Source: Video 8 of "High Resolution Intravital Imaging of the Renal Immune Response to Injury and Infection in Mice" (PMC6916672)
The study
The authors hold the exposed kidney of a living, anaesthetised mouse steady under a gentle vacuum window and film immune cells in the superficial renal cortex by confocal microscopy, in unchallenged tissue and after local sterile injury or bacterial infection.

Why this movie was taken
It belongs to the sterile injury experiments. The kidney of a CX3CR1+/GFP reporter mouse was over-exposed to a fluorescence lamp at maximum intensity, to damage a large area. Green is GFP in CX3CR1-positive resident mononuclear phagocytes; magenta is an injected anti-CD41 antibody (Brilliant Violet 605) marking platelets, used to visualize blood flow. Neutrophils were also labelled, but their channel is left out of this version. Single panel, 20x objective; twenty stacks at 5 min intervals, and the companion version with neutrophils is described as a 3D projection of stacks 51.7 µm deep. Printed clock (h:min:s) runs from 00:00:00 to about 01:25:30. Text labels appear on screen. Scale bar 50 µm.

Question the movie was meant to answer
How do the CX3CR1-positive cells and the platelet signal behave over time after light injury, and where do any changes occur?

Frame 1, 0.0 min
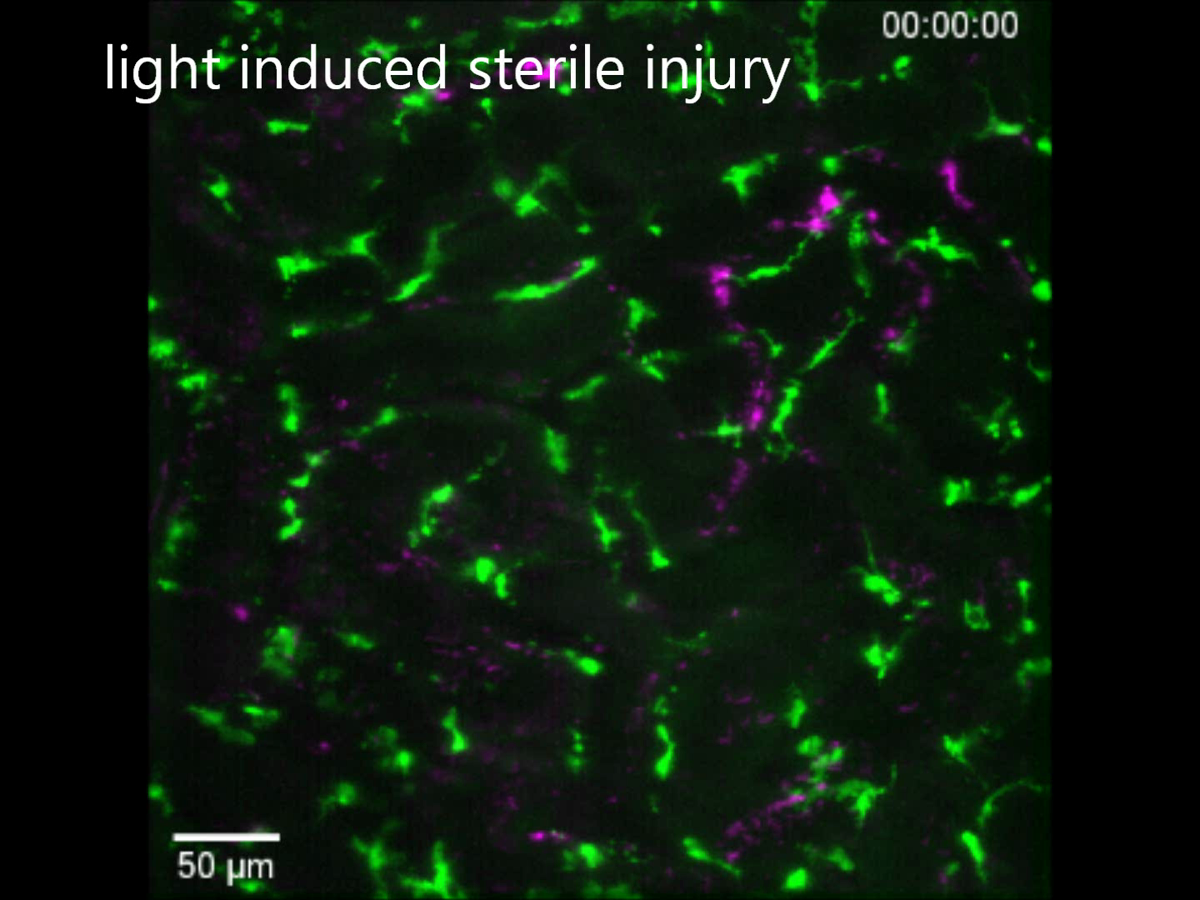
The superficial renal cortex is packed with tubules, and the narrow interstitium between them carries peritubular capillaries and a network of resident mononuclear phagocytes. In kidney generally, these phagocytes sample their surroundings and the capillary wall with fine processes while their bodies stay largely in place. Here CX3CR1-GFP shows many separate cells across the field, elongated or branched, some with processes tens of micrometres long. They line the edges of dark, unlabelled spaces that are probably tubules, which explains their stretched shapes.

Anti-CD41 marks platelets, which normally pass through capillaries too quickly to be resolved individually in a slow stack. Much of the platelet signal is faint and speckled along presumed capillary paths, but one group of vessels between phagocytes holds brighter, clumped CD41. These may be platelets already slowed or adhering after the lamp exposure, though one time point cannot separate that from blood caught in transit.

Intense light probably injures cells through heat and reactive oxygen species, without microbes. The experiment asks whether phagocytes then move, change shape or die, and whether platelets accumulate or flow fails. For now, the phagocyte network looks intact and evenly spread, with no obvious cluster or cleared area marking a lesion.

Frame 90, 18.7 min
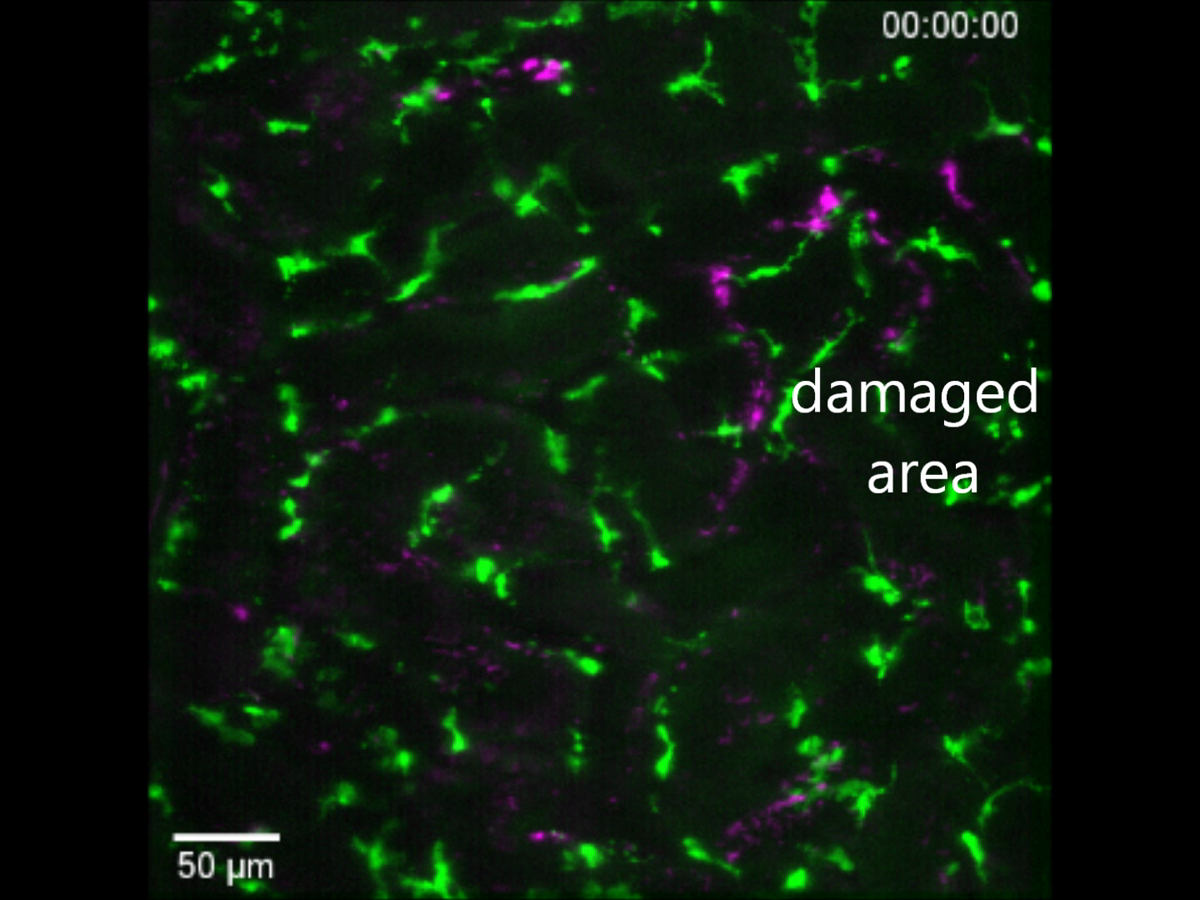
The tissue has had no time to respond: the printed clock still reads 00:00:00, and every phagocyte and platelet clump holds exactly the same shape and place, so this is the first stack held on screen. It cannot be read as phagocytes staying still or platelets staying stuck.

What is new is the authors' placement of the damage, in the region beside the vessels with the brightest clumped CD41. That fits platelets slowing or adhering where light hurt the endothelium, though the label's edges are loose. The phagocytes there still have bodies and processes like those elsewhere, so they retain GFP and have probably not yet ruptured, even if already stressed.

My earlier mention of a single bright platelet group needs correcting: another compact CD41 clump lies beside phagocytes well away from the labelled area, so bright platelet signal alone does not mark the lesion.

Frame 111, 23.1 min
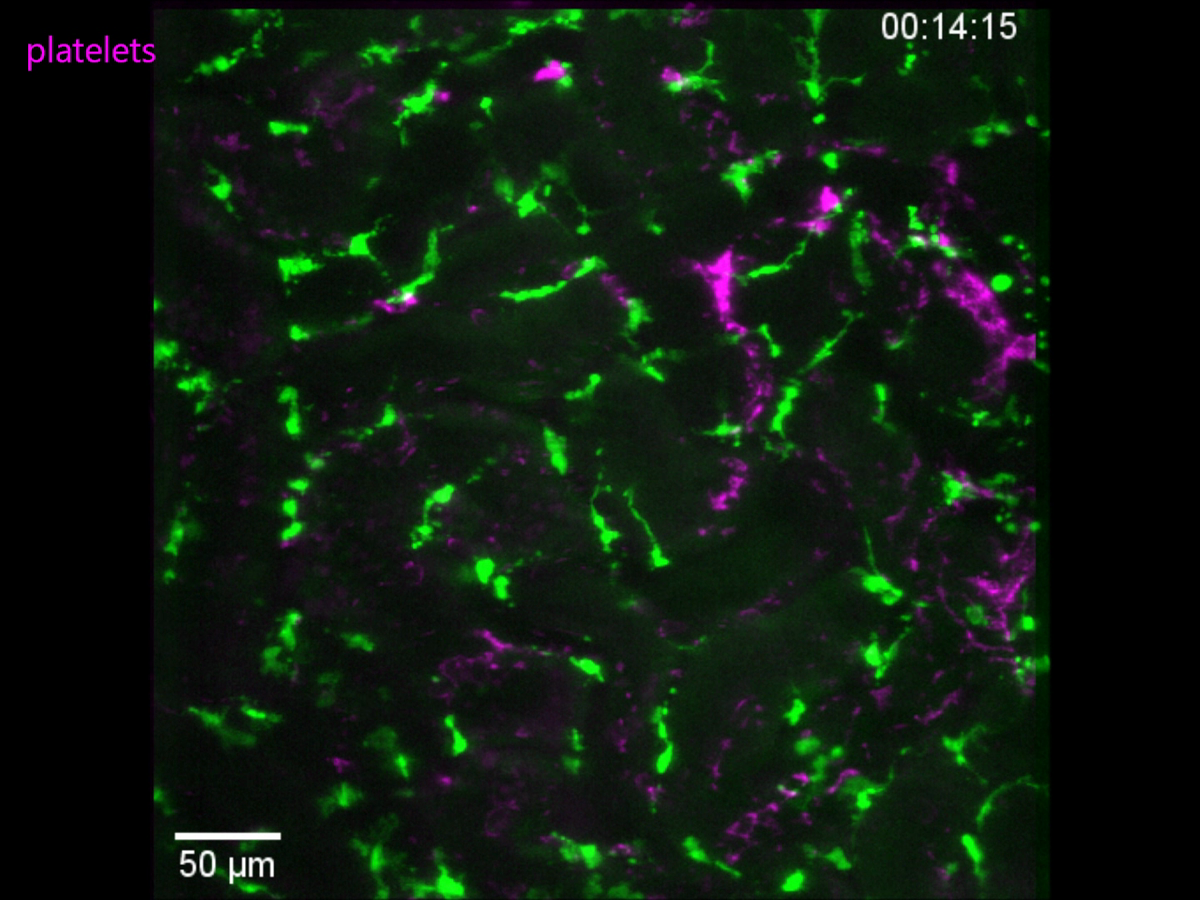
Platelets are now building up in the vessels of the damaged area, the first clear response to injury. Over 14 minutes on the printed clock, CD41 rises from faint specks to a thick band at the lesion's outer side, with a branching network below it. The band is hinted at by about 5 minutes, obvious by 9:30 and still growing. The clump at the lesion's inner border also enlarges in place, which favours adhesion over passing blood. Light-injured endothelium probably captures and activates platelets, which recruit more; slowed flow would add to this, but flow is not resolved. Smaller deposits appear elsewhere, so the response is concentrated rather than exclusive.

Phagocytes beside the new band are losing their form: one branched cell begins to break into beads between about 5 and 10 minutes, and small round GFP specks multiply nearby. This suggests blebbing and death. One larger round body behaves differently: a smooth GFP cell about 9 µm across sits at the lesion's far edge until 4:45, and at 9:30 that spot is empty while a similar cell lies about 30 µm away beside the band. If it is the same cell it moved at several µm per minute, as a monocyte might. Away from the lesion, phagocytes largely keep their places and processes, with no visible migration toward it.

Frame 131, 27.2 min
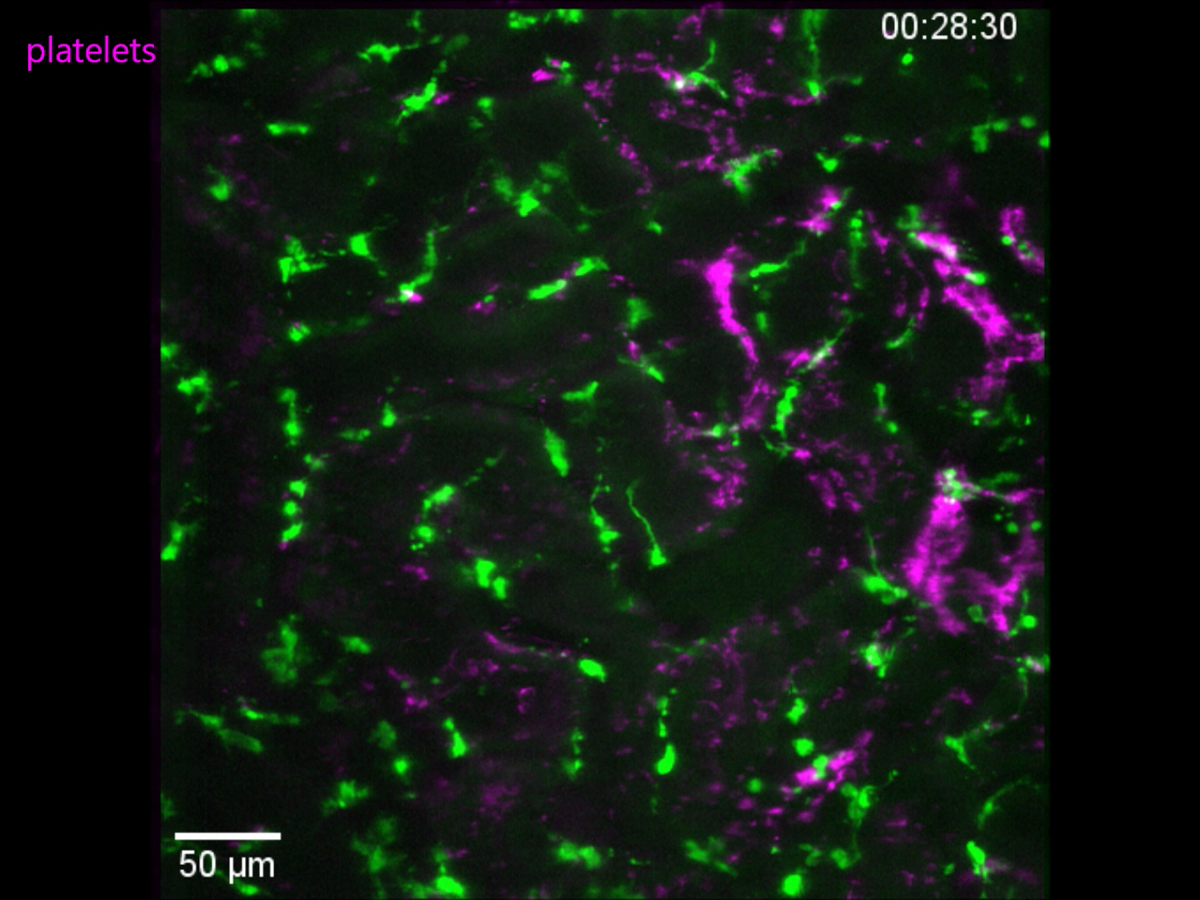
Platelet deposition is now spreading from vessel to vessel within and around the damaged area. In its lower part, thin CD41 branches at 14 minutes thicken most sharply between 19:00 and 23:45, and by 28:30 form broad bands curving around a dark space, probably a tubule wrapped by peritubular capillaries. The outer band also brightens, and the inner clump extends along its vessel. Activated platelets probably recruit others on injured endothelium, narrowing the lumen and slowing flow, which would favour further trapping.

Finer deposits appear between these sites and in nearby tissue outside the lesion. Two small clumps farther away shrink or break up, so those were transient, while the lesion's deposits persist and grow.

Phagocytes do not converge on the platelets. Some in the lesion shorten, and a slender one becomes beaded, consistent with process loss or death. GFP and CD41 overlap on several cells, which could mean contact or uptake, but projection through depth could also superimpose them. Most distant phagocytes hold their places.

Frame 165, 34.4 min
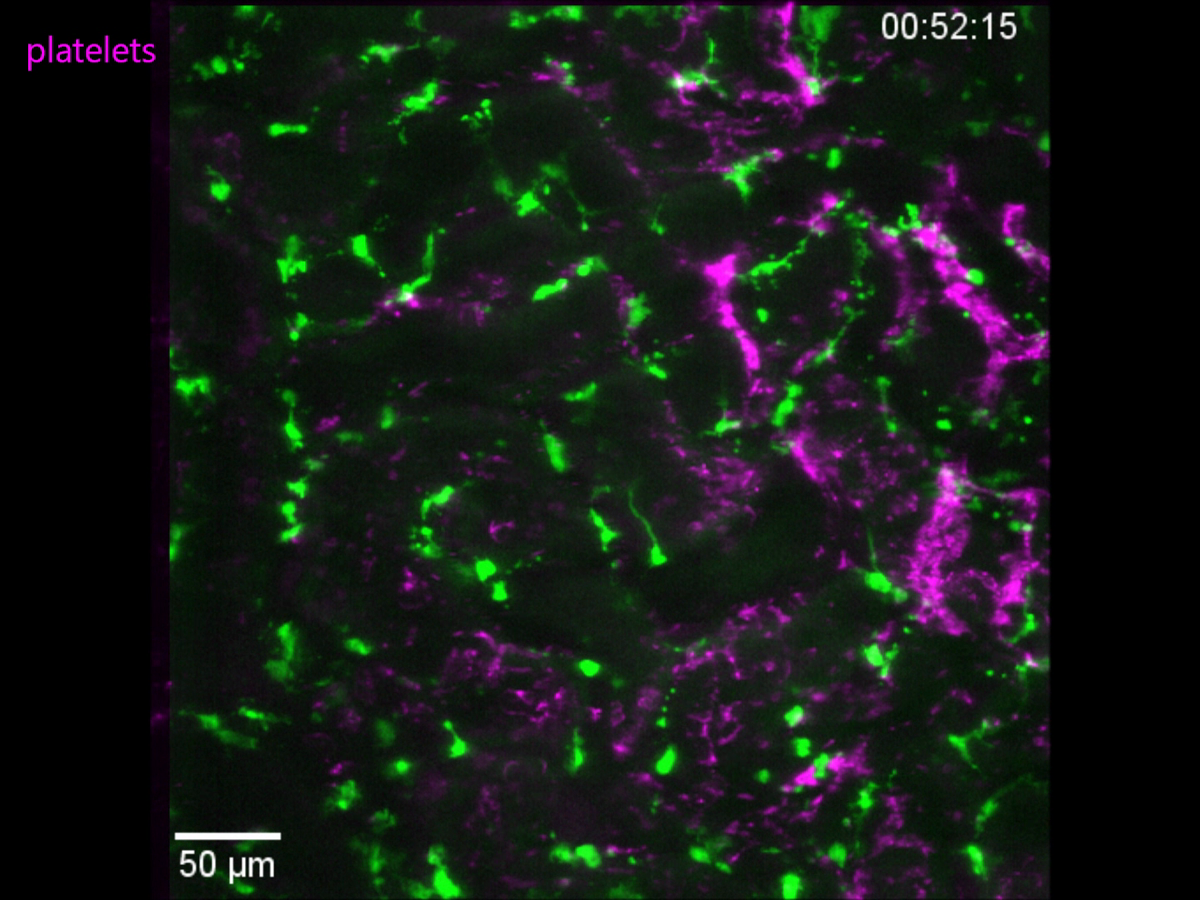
Platelet deposition has changed from thickening the first clots to recruiting more vessels. From 28:30 to 52:15 the lesion's large CD41 bands hold their positions and widen little, as expected if those lumens are nearly filled or flow no longer delivers platelets, though neither is shown directly. A fainter strand parallel to the outer band fills in after about 33 minutes, and a short branch between the inner and lower deposits consolidates after about 43. Beyond the lesion, a new deposit appears at a vessel above it by 47:30 and thickens by 52:15, while a compact deposit below the lesion, already dense by 33 minutes, persists. Speckled CD41 also becomes a fine network around tubules below. Released activators or sluggish downstream flow could explain this spread, but so could leukocytes: in the companion version of this recording, neutrophils crowd this lower tissue by 52:15.

Phagocytes in the lesion continue to break down: a strand beside the outer band disperses into specks, while the cell-sized round GFP body stays fixed beside the band. One neighbour instead lengthens along its vessel, although its extension looks beaded. Below the lesion, several spindle-shaped phagocytes draw up into rounder bodies, one leaving a trail of beads, which suggests process retraction. Most cells elsewhere keep their places, with no convergence on the clots.

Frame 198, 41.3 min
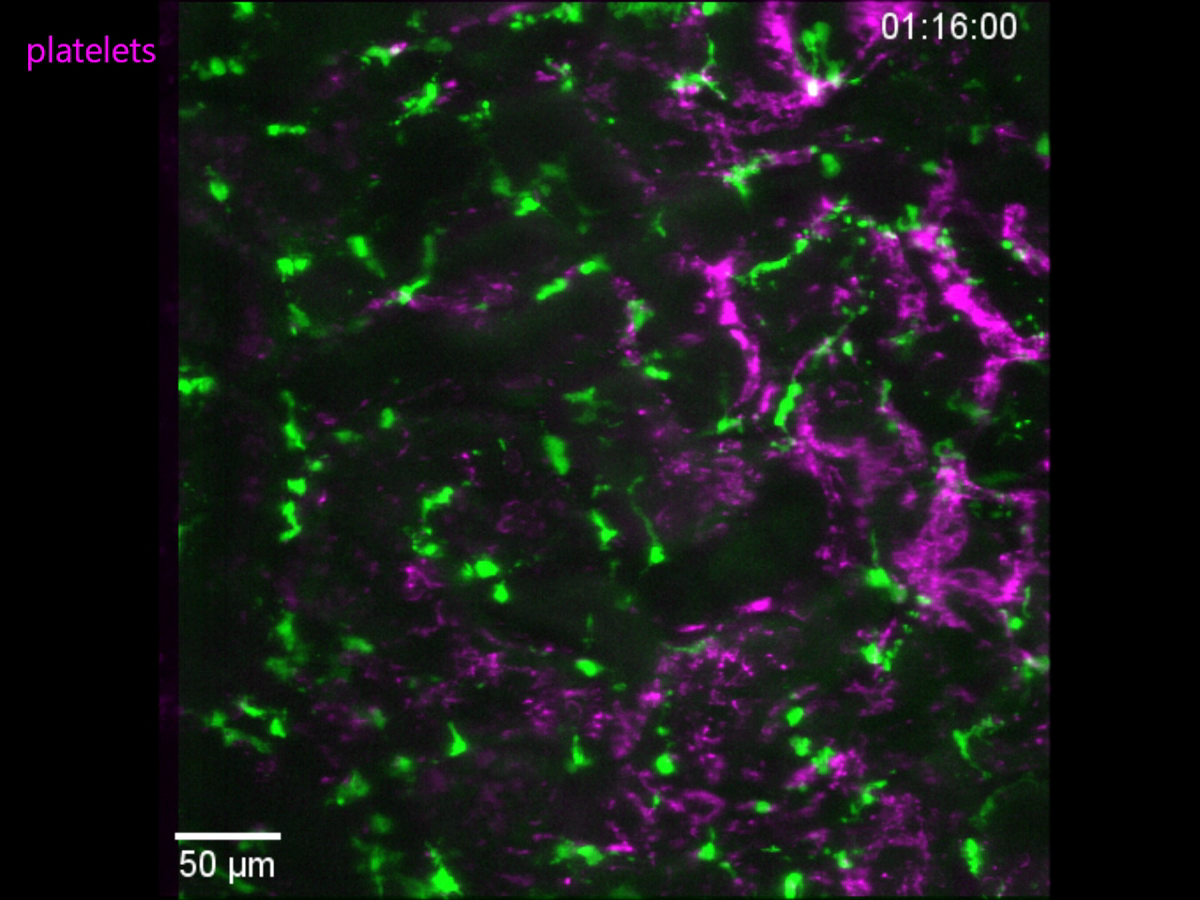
Platelet deposition is now joining the lesion's separate clots around a tubule. From the short branch below the inner clump, CD41 extends by 57:00, then curves around a round dark space from 1:01:45 and reaches the lower deposit by about 1:11, probably as successive peritubular capillaries trap platelets. A compact clump also appears by 57:00 beside the neighbouring tubule and persists. The deposit at the vessel above the lesion broadens steadily until it flanks the phagocyte there on both sides, so this vessel is still capturing platelets when the first clots have nearly stopped growing.

Older clots are being remodelled: the inner one narrows and breaks into segments while CD41 extends farther along its vessel, and the lower one becomes broader and slightly less dense. Contraction, shedding or partly restored flow could explain this. The compact deposit below the lesion also loosens by 1:16, amid speckled CD41 that keeps increasing in the same tissue.

Most phagocyte bodies stay put without converging, though some processes outside the lesion fade or shorten, and cells below the lesion stay rounded. Small round GFP bodies near the outer band come and go, but the cell-sized one beside it holds its place until 1:01:45, then flattens and is only a thin remnant by 1:11. It may have spread along the clot, moved in depth or begun to break down.

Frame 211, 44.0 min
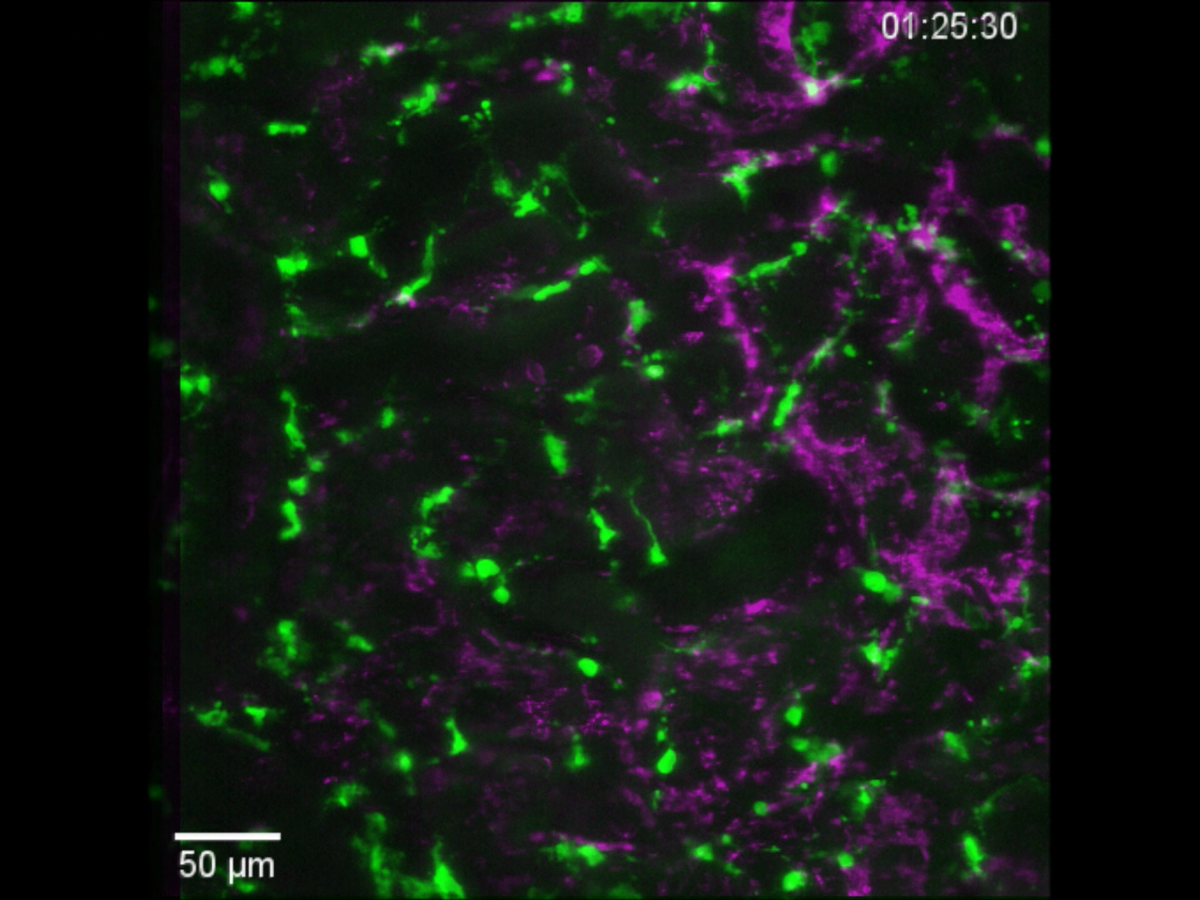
Platelets are still accumulating at 1:20:45, the last stack shown before editing intervenes. CD41 increases around the presumed tubule linking the inner and lower deposits and continues to rise slowly below the lesion, while the outer band and lower deposit change little. The inner clot is the exception: its segments are thinner and more separate than at 1:16, so contraction or local shedding probably continues there. Platelet capture is thus still spreading between vessels while an older clot is rearranged.

After that the whole scene dims because the film has begun to dissolve toward another stack, even as the clock moves to 1:25:30. The fall in CD41 across the outer band and lower deposit is therefore not platelets detaching, and it says nothing about returning flow.

The phagocyte network still holds its places, including a slender cell with a long process near the lesion's inner edge. Beside the lower deposit, one phagocyte looks rounder and its upward process fades, suggesting retraction, though a focal shift could hide it. Over about 85 minutes, then, platelet accumulation centres on injured vessels, while resident phagocytes show local fragmentation but no mass migration toward the clots.

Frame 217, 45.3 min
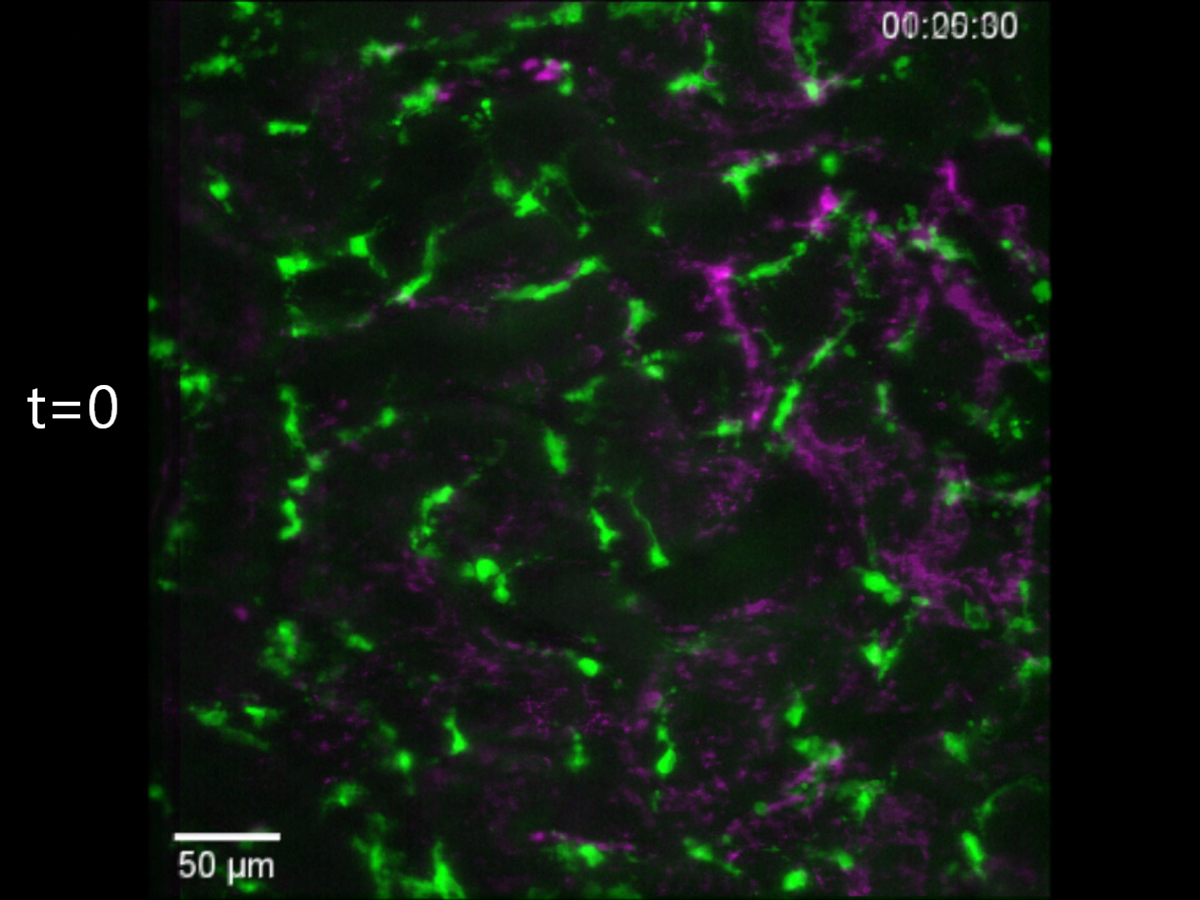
The tissue itself is not changing here: the movie dissolves from the last stack back to the first, with both printed times superimposed, so the falling CD41 is not clot clearance. The overlap is still useful, because it sets the injured kidney directly against its starting state.

Most phagocyte bodies outside the lesion coincide in the two stacks, which supports a resident network that stayed in place for about 85 minutes. CD41 fades most along the outer band and lower deposit, confirming that these platelets accumulated after the start. The inner clump persists in the blend because platelets were already there, while a small clump far from the lesion reappears, so that early deposit was transient.

Beside the outer band, a branched GFP strand returns where only fragments remained, and distant phagocytes regain longer processes. Local fragmentation is therefore probably real; the distant shortening could be retraction or a focal shift.

